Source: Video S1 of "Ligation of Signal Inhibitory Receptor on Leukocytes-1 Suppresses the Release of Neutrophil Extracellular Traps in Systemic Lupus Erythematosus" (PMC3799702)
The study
The authors isolate neutrophils from the blood of healthy donors and SLE patients and study neutrophil extracellular traps (NETs, DNA released by neutrophils together with granule proteins). They test anti-neutrophil antibodies, patient plasma, signalling inhibitors and antibody ligation of the inhibitory receptor SIRL-1.

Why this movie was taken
It is the live-imaging part of the plasma experiments. Neutrophils from a healthy donor, on a glass-bottom dish at 37°C, are exposed to 20% plasma from SLE patients; no SIRL-1 ligation is mentioned for this movie. Blue is Hoechst 33342, which labels the DNA of all cells. Green is Sytox Green, present in the medium; it is a DNA dye that cannot cross intact cell membranes, so it reports DNA accessible from outside. Single panel, two-colour overlay, 40x objective. The methods give one image pair per minute over 3 h; the file has 179 frames. No clock or scale bar is visible in the first and last frames.

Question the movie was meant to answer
What happens to the nuclei and DNA of healthy neutrophils during exposure to SLE plasma, does the green signal change, and if so when, where and in how many cells?

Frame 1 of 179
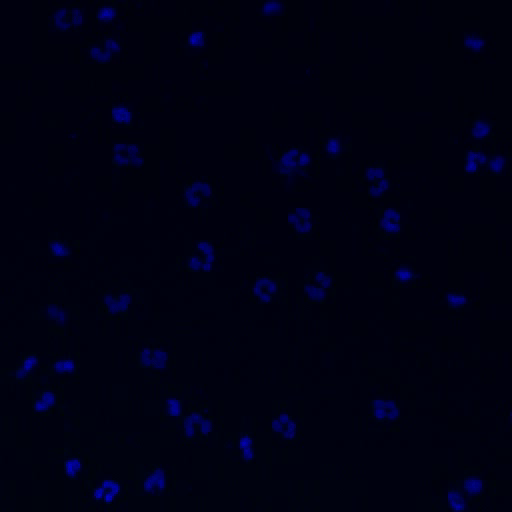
These are healthy-donor neutrophils, short-lived blood cells whose chromatin is packed into a few lobes joined by thin bridges, a pliable form thought to help them squeeze through tissue. Besides engulfing microbes and degranulating, neutrophils can release NETs: in other work, granule proteases and histone modification loosen the chromatin, the nuclear envelope fails and DNA escapes, often through a ruptured plasma membrane. SLE plasma can carry autoantibodies, immune complexes and cytokines that might drive this through Fc and other receptors. The experiment asks whether such plasma pushes these cells to expose their DNA, which Sytox would report.

At the start the cells are essentially intact. About 40 nuclei take up Hoechst, and none shows clear Sytox signal, so plasma membranes are still excluding the dye. Many nuclei are open horseshoes or rings with distinct lobes, so their chromatin remains condensed and segmented; these cells have probably flattened onto the glass. Others are smaller, brighter and compact, probably rounder or less spread cells with overlapping lobes, though early apoptotic condensation cannot be excluded from one frame. One cell near the centre of the upper half has faint Hoechst-positive wisps beside its lobed nucleus; without Sytox signal there, I would not call them a NET.

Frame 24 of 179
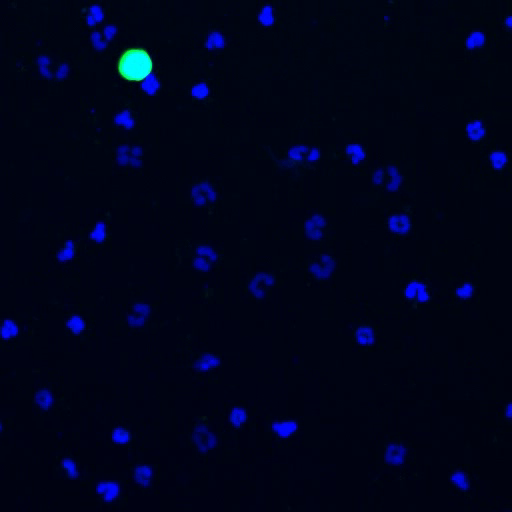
Over about 23 minutes the neutrophils stay overwhelmingly intact and active: nearly all remain Sytox-negative, with lobed nuclei. Many of the compact nuclei change position and outline between frames, as expected when crawling cells deform their nuclei, while many open rings and horseshoes barely move, consistent with spread, adherent cells. This motility makes apoptosis less likely for the compact cells as a group. Hoechst brightens across the population, more likely from continued dye loading than chromatin change.

One strongly Sytox-positive body appears near the upper edge between frames 9 and 13. It is round, smooth and larger than the nuclei, so it is probably a dead, permeable cell with swollen chromatin, though saturation could hide lobes. It is already bright when first seen and then shifts into the field, so it may have drifted in rather than died here. A Sytox-negative neutrophil stays beside it, perhaps attached. No DNA strands extend from it, so NET release is unproven. The Hoechst-positive wisps noted earlier persist without clear Sytox.

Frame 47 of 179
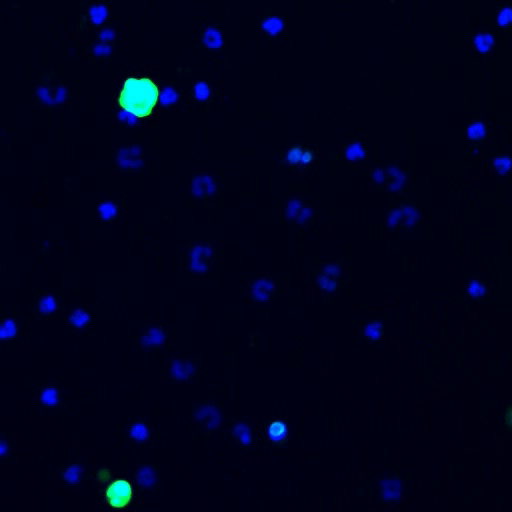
Neutrophils that began this movie intact are now losing their membrane barrier. Three cells followed from the Sytox-negative state become positive late in this interval, one by frame 43 and two more by frame 47, while most of the roughly 40 remain negative and many still crawl. The first has a compact, lobed nucleus, an open horseshoe at the start of the movie, which rounds up between frames 39 and 42 with only a trace of Sytox. It is a small, strongly Sytox-positive ball at frame 43, then widens about 1.5-fold within three minutes. This order, lobes lost, membrane permeable, chromatin expanding, fits NET-type death, but lytic necrosis could look similar. A previously motile compact cell also rounds just before Sytox floods in, whereas the cell with the Hoechst wisps now holds two smooth, weakly Sytox-positive balls. The latter could be late apoptosis.

The first positive body enlarges and turns scalloped, so its DNA is probably still loosening; its two neighbours remain intact. No strands are visible, so exposed DNA stays local. Without a control-plasma movie, SLE plasma cannot be assigned as the cause.

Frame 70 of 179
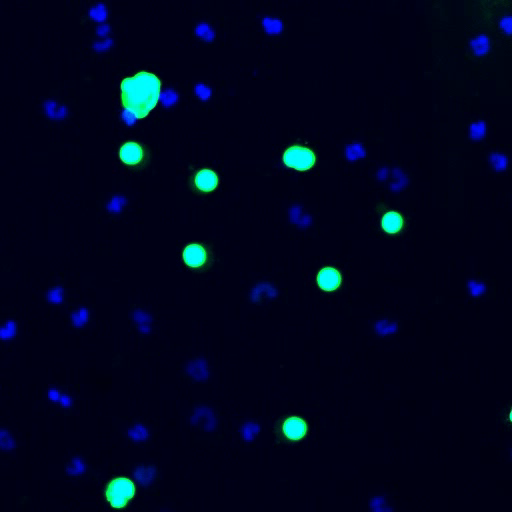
Death is now accelerating, and it falls mainly on one group of neutrophils. Five more cells become strongly Sytox-positive, making about nine plus one at the edge, and all five had open, spread nuclei; the compact, crawling cells largely remain intact. Adhesion or activation may make spread cells more vulnerable.

In these five cells, Sytox enters while the nucleus is still lobed and its footprint has not grown. The lobes then draw together, the footprint shrinking by roughly 10 to 25%, and fuse into a smooth sphere within about four to eight minutes, which then widens only slightly. This differs from the compact cells at frame 47, which rounded first. In PMA-driven NET formation, chromatin expands long before the membrane ruptures [PMC6138659], so lytic or pore-driven injury, perhaps by complement if active, is a serious alternative, as is phototoxicity. Dye entry is not rupture, however: permeability can rise before the cell bursts [PMC10285529]. The two weakly positive cells also swell, making late apoptosis less likely. DNA remains compact, without clear strands; a faint Sytox-positive halo or small round body beside several nuclei suggests that some nucleic acid leaks into cell remnants or blebs. Another horseshoe nucleus and a neighbour of the scalloped body may be starting to admit Sytox.

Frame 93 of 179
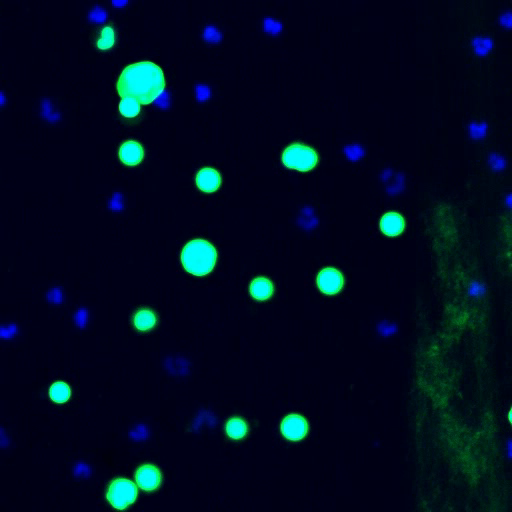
Death now spreads beyond the spread neutrophils. Seven more become Sytox-positive, making about sixteen plus one at the edge. They include compact cells, such as the one beside the scalloped body, while several open nuclei stay negative, so the vulnerability I proposed at frame 70 is only partial. Five of the seven visibly admit Sytox while still lobed, again placing membrane leak before lobe fusion. Their pace differs: one becomes a ball within a minute of leaking, while another still has a two-lobed outline about eight minutes later. One compact two-lobed nucleus, however, merges just before Sytox enters, so the order varies.

One established sphere, nearly constant for about ten minutes, then swells about 1.5-fold in diameter over roughly twelve minutes and slows again. Chromatin can therefore loosen again after rounding, probably as its remaining restraints weaken.

A faint, fibrous Sytox-positive veil drifts down one side, over neutrophils that stay negative. It is probably dilute extracellular DNA, possibly NET material, but no cell here is seen releasing it; dye-binding plasma aggregates remain possible.

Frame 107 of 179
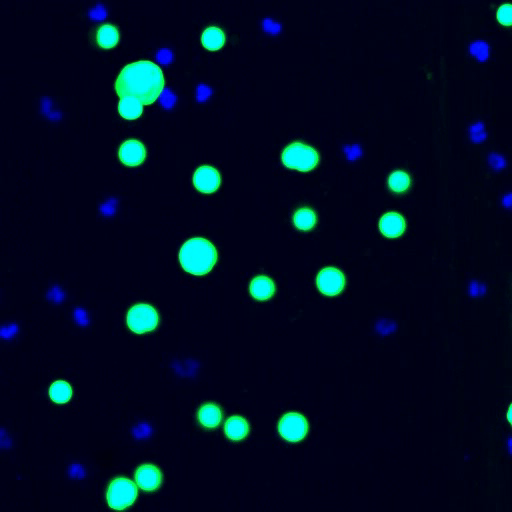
Membrane failure continues to spread: five more neutrophils admit Sytox, one of them at the edge of the field, so about half of the visible cells are now positive. Three had open, spread nuclei, which supports greater vulnerability of spread cells, though at least two other open nuclei stay negative and compact cells are dying too.

In the four cells that can be followed, Sytox enters while the nucleus is still lobed, and the lobes merge into a sphere within about three to seven minutes. Leak before fusion is therefore the usual order here, favouring lytic or pore-driven death over classical NET formation, though not proving it. One older sphere swells about 1.4-fold in diameter over roughly 14 minutes and others enlarge slightly, so chromatin loosening is slow and uneven. No strands emerge.

Surviving cells still crawl: one Sytox-negative neutrophil travels to the scalloped body and stops beside it, possibly by chemotaxis or by chance. The fibrous veil drifts out of the field, so it was unanchored, and a neutrophil it covered stays negative.

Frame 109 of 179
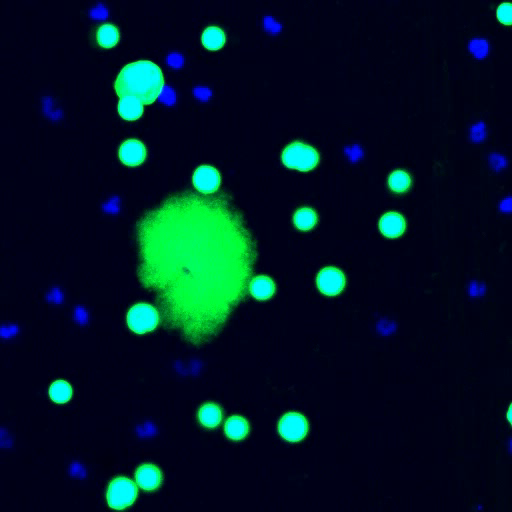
One neutrophil now expels its chromatin: the largest of the smooth Sytox-positive spheres bursts within about a minute and becomes a diffuse DNA cloud. The cloud first spills asymmetrically around a Hoechst-positive core, then by the next minute fills in around it and covers roughly ten times the sphere's area, and the core's Hoechst signal fades as the DNA spreads and thins.

This sphere was already permeable to Sytox, so dye entry and DNA release are separate steps. Slow swelling followed by sudden escape suggests that loosened, mutually repelling chromatin strained a remaining barrier, probably nuclear envelope or cell remnants, until it tore. Such swelling-driven rupture is known from NET formation in other work.

The event is NET-like, so my frame 107 leaning toward lytic death over NET formation was too strong, although granule proteins are not labelled here. The cloud reaches neighbouring spheres without bursting them, and no further cell becomes Sytox-positive.

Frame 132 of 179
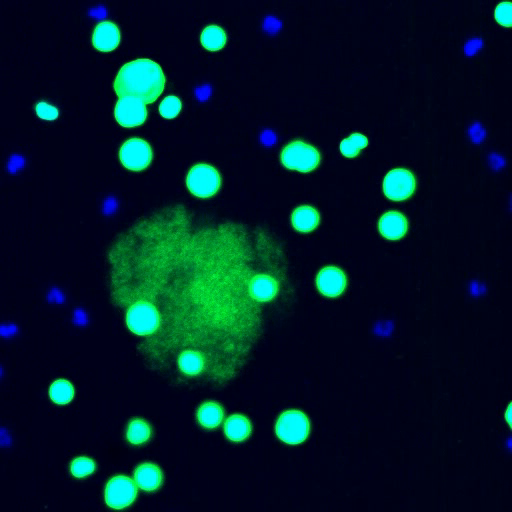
The expelled chromatin keeps decondensing and slowly shifts. The cloud dims and grows to roughly 1.5 times its area, mostly within the first ten minutes, then slows, as if initial stress has relaxed and the same DNA is diluted over more space. As a whole it drifts by about one sphere diameter: one margin pulls back from a neighbouring sphere, breaking into lobes, while the opposite margin advances. It stays in the field where the earlier veil drifted away, so it is probably a deformable mesh, tangled with or only partly stuck to the glass and nearby remnants. No long strands form.

Six more neutrophils admit Sytox, bringing positives to about 27 of 45 visible bodies, plus the cloud. The spread cell at the cloud's advancing edge leaks while still lobed, then rounds within about eight minutes. Extracellular histones can kill neutrophils, though fibrinogen, a plasma protein, can protect them [PMC7366688]; here most new deaths occur away from the cloud, so contact is not required. One two-lobed nucleus remains unfused about ten minutes after becoming positive, so fusion speed varies.

Several older spheres swell, one about 1.4-fold in diameter, yet none bursts: permeability is common, full release still rare. Some Sytox-negative cells still crawl.

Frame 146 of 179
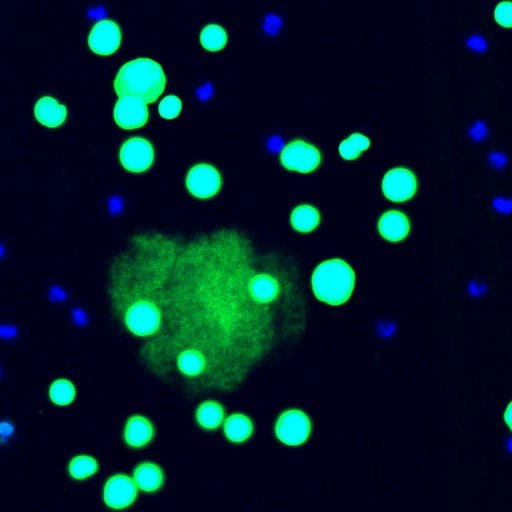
Membrane failure has slowed, while neutrophils that are already permeable keep loosening their chromatin. Only one more cell, at the edge of the field, admits Sytox, weakly and near frame 146; the earlier interval of similar length had five. The susceptible cells may be largely used up, or the plasma stimulus is fading.

One smooth sphere beside the cloud swells about 1.4-fold in diameter, mostly within five minutes, then slows without bursting. Its remaining barrier probably yields abruptly and then holds again. It swells before the cloud's edge comes near, so contact is not needed. A two-lobed permeable nucleus enlarges and nearly merges over 14 minutes, while another keeps its lobes, so fusion can be much slower than three to seven minutes.

The released DNA no longer clearly expands: one margin recedes while the opposite side extends. The slow drift therefore continues without further spreading, as expected of a deformable, only partly anchored mesh, perhaps moved by flow.

Surviving neutrophils still crawl; one reaches a permeable body and stays Sytox-negative.

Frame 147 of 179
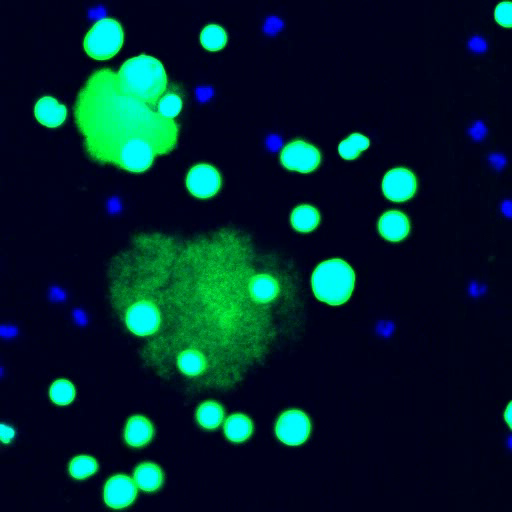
A second neutrophil now expels its chromatin. The smooth, already permeable sphere pressed against the scalloped body bursts within a minute into a dense Sytox-positive cloud, roughly seven times its area. Only a dimmer Hoechst-positive zone remains at its centre, so condensed chromatin is thinning as it spreads. The sequence repeats the first release, with a long permeable phase, here more than an hour, and then abrupt failure, which strengthens the idea that loosened chromatin tears a remaining barrier.

Like the first, this sphere had swollen to about 1.5 times its early diameter before it burst, yet similar and bigger bodies remain closed. Swelling may therefore be needed without being enough, with barrier strength setting the moment; in PMA-driven NET formation larger cells also rupture later than small ones [PMC6138659]. The DNA flows around its neighbours and nudges the scalloped body without rupturing any. A nearby sphere swells about 1.2-fold in diameter in the same minute; mechanical disturbance or coincidence could explain this.

The weakly positive edge cell becomes strongly positive while still lobed, again showing leak before fusion. The older cloud barely changes. NET-like release is recurring, but granule proteins remain untested here.

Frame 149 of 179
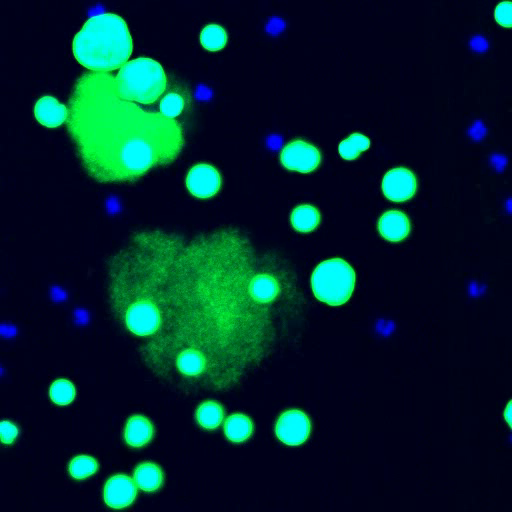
A permeable neutrophil next to the second release is now loosening its chromatin very rapidly without bursting. This is the sphere that had just begun to swell, and it widens about 1.5-fold in two minutes, faster in the first. Its once uniform DNA becomes mottled inside a sharp, rounded edge, so the chromatin is probably thinning while a stretched envelope or cell remnant still holds it. Swelling well beyond the 1.2-fold noted at frame 147 makes a passing mechanical disturbance a less complete explanation. Granule or nuclear proteases freed by the burst might weaken its barrier, but three other bodies touching the cloud do not swell, so exposure alone is not enough.

The new cloud spreads by roughly a quarter in area, far more slowly than during rupture. Its central Hoechst-positive zone is gone by the first minute, so little condensed chromatin remains. The older cloud is nearly static, and no further neutrophil admits Sytox.

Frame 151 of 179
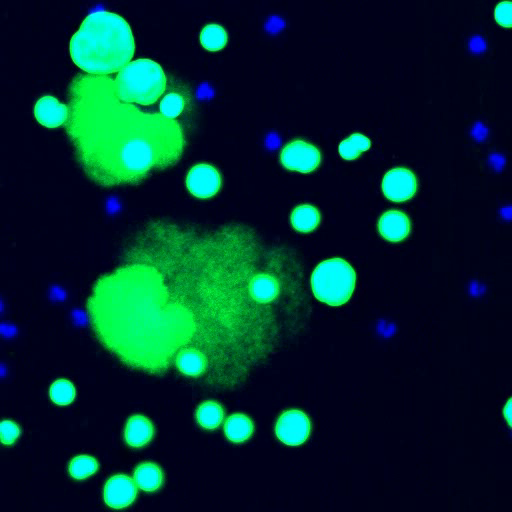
A third neutrophil now expels its chromatin, only about three minutes after the second. This permeable sphere at the margin of the oldest cloud is smooth and almost constant in size until frame 149, having swollen to about 1.5 times its early diameter long before, like several neighbours. Within a minute it bursts into dense Sytox-positive DNA around a stretched Hoechst-positive core. By the next minute the DNA covers about nine times the sphere's area and the core has gone, so the remaining compact chromatin unfolds quickly once its barrier fails. All three bursting spheres had swollen and then held for many minutes, so rupture follows a delayed failure of the barrier rather than the swelling itself.

The new DNA pushes the older mesh aside rather than visibly mixing with it, suggesting that each cloud is an entangled, gel-like body. Two other spheres in the old cloud stay closed, so long contact with extracellular DNA is not sufficient to trigger release.

The mottled sphere beside the second cloud widens only about 1.1-fold more and holds, so extreme swelling need not mean immediate rupture. A Sytox-negative neutrophil touching the new cloud still excludes dye, and no new cell becomes permeable. Two close releases could be chance or similar timing of death.

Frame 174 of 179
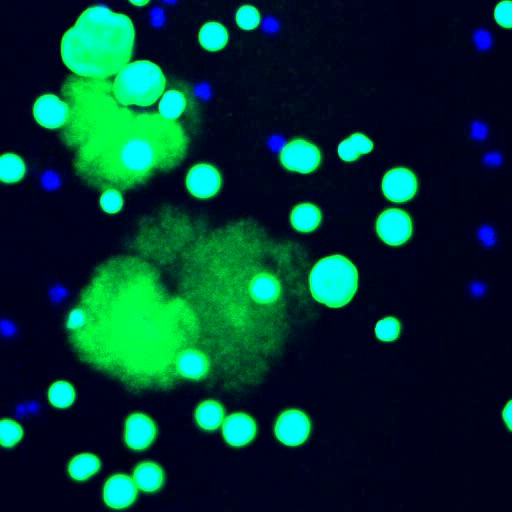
The released chromatin is now relaxing, and no further sphere bursts. The third cloud spreads about 1.5-fold in area, mostly within twelve minutes, while it and the second cloud dim and become granular at their edges. As after the first release, rapid escape gives way to slow decondensation of an entangled mesh.

Three more neutrophils become permeable. In an isolated cell, a horseshoe nucleus shifts and contracts by frame 157, admits Sytox while still uneven and lobed at 158, and is smooth one minute later, so leak precedes fusion again. A compact cell beside the second cloud becomes strongly positive at frame 164. Another, touched by the third cloud from frame 152, excludes Sytox for about twenty minutes and turns positive at 172. Extracellular histones or proteases might have contributed, but the delay, the isolated death and a still-negative neighbour at the second cloud argue against a simple contact rule.

The mottled sphere bulges lopsidedly without opening, so its barrier probably yields locally. Already positive bodies enter from the edges; one travels for about twelve minutes beside a Sytox-negative neutrophil, perhaps tethered to it, then stops. Some survivors still crawl.

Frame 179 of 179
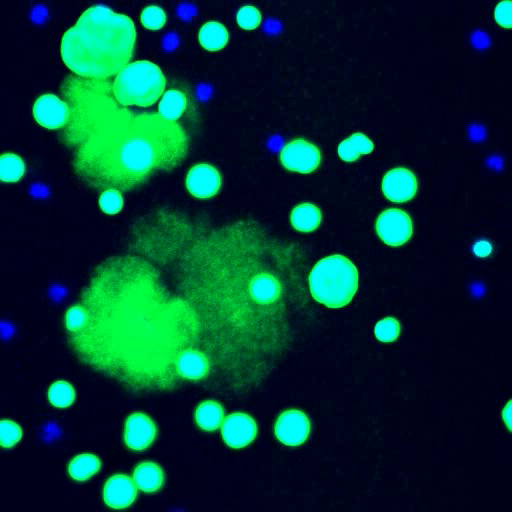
One more neutrophil loses its membrane barrier, and the order is again clear. A compact, Sytox-negative cell far from any cloud shifts position, starts to admit Sytox by frame 177 while its nucleus is still uneven and lobed, and is a small, bright ball two minutes later. Leak again precedes rounding, here faster than the usual three to seven minutes, and this cell needed no contact with released DNA. The cell caught in the third cloud's margin rounds up and enlarges, so it is following the same course.

The three clouds barely change and no sphere bursts, including the mottled one. A Sytox-positive body keeps entering beside Sytox-negative cells moving in a similar direction, possibly tethered or carried by flow; other survivors still crawl.

By the end about 33 of 47 visible bodies are permeable, but only three cells visibly expelled their chromatin. Exposed DNA is therefore common and full NET-like release rare, and without control plasma neither can be assigned to SLE plasma.

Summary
Healthy neutrophils began with condensed, lobed nuclei and membranes that excluded Sytox, and many crawled. The first death among tracked cells came at about 42 minutes (frame 43). Membrane failure then spread cell by cell, fastest between about 50 and 130 minutes, and continued more slowly to the end. Usually Sytox entered while the nucleus was still lobed; the lobes then drew together and merged into a smooth sphere, mostly within about one to eight minutes. A few compact nuclei rounded just before the dye flooded in. Many spheres later swelled, often about 1.5-fold in diameter within some ten minutes, probably as loosening chromatin strained a remaining nuclear or cellular barrier. In three already swollen cells that barrier failed abruptly, near 107, 146 and 149 minutes, and chromatin escaped as clouds roughly seven to ten times the sphere's area. Each cloud then spread more slowly, and the clouds behaved like entangled, deformable meshes. By 178 minutes about 33 of 47 visible bodies were permeable, some having entered the field already positive, while some Sytox-negative survivors still crawled. The movie therefore separates two steps: common membrane failure and rare chromatin release.

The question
The movie answers this partly. It clearly shows that Sytox signal rises, when and where: no clear signal at frame 1, about nine positive bodies plus one at the edge at frame 70, about 27 of 45 at frame 132 and about 33 of 47 at frame 179. Most exposed DNA stays in compact, rounded bodies; it spreads outside in only three releases (frames 108–109, 147 and 150–151). Lobed nuclei collapse into spheres, and several swell. The clouds look NET-like, but granule proteins are not labelled, so NET identity is unproven. Without control plasma or an untreated movie, SLE plasma cannot be assigned as the cause; phototoxicity and lytic injury remain possible.

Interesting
Membrane leak usually precedes lobe fusion, and nuclei show no expansion before it, whereas in PMA-driven NET formation chromatin expands well before the membrane ruptures [PMC6138659]. This could mean pore-driven or complement injury, although dye entry is not rupture. I am fairly sure of the order, unsure of the mechanism. Heat-inactivated or complement-depleted plasma, gasdermin inhibition and lower light exposure would test it.

Permeable spheres can wait tens of minutes before bursting. All three that burst had first swollen to roughly 1.5 times their early diameter or more, but swelling did not guarantee release: similar spheres, and a much larger mottled one, stayed closed. A barrier, possibly lamina or cytoskeletal remnants, may set the threshold. The delay is clear, the barrier inferred. Imaging lamin B, actin and plasma membrane, with protease or PAD4 inhibitors, would test it.

Spread cells with open nuclei tended to die earlier than compact, crawling ones. Adhesion or activation might sensitise them, or spreading might already mark injury. My confidence is moderate, because compact cells also died, including the very first, and the sample is small. Tracking cells on adhesive and passivated surfaces, with integrin blockade and control plasma, would test it.

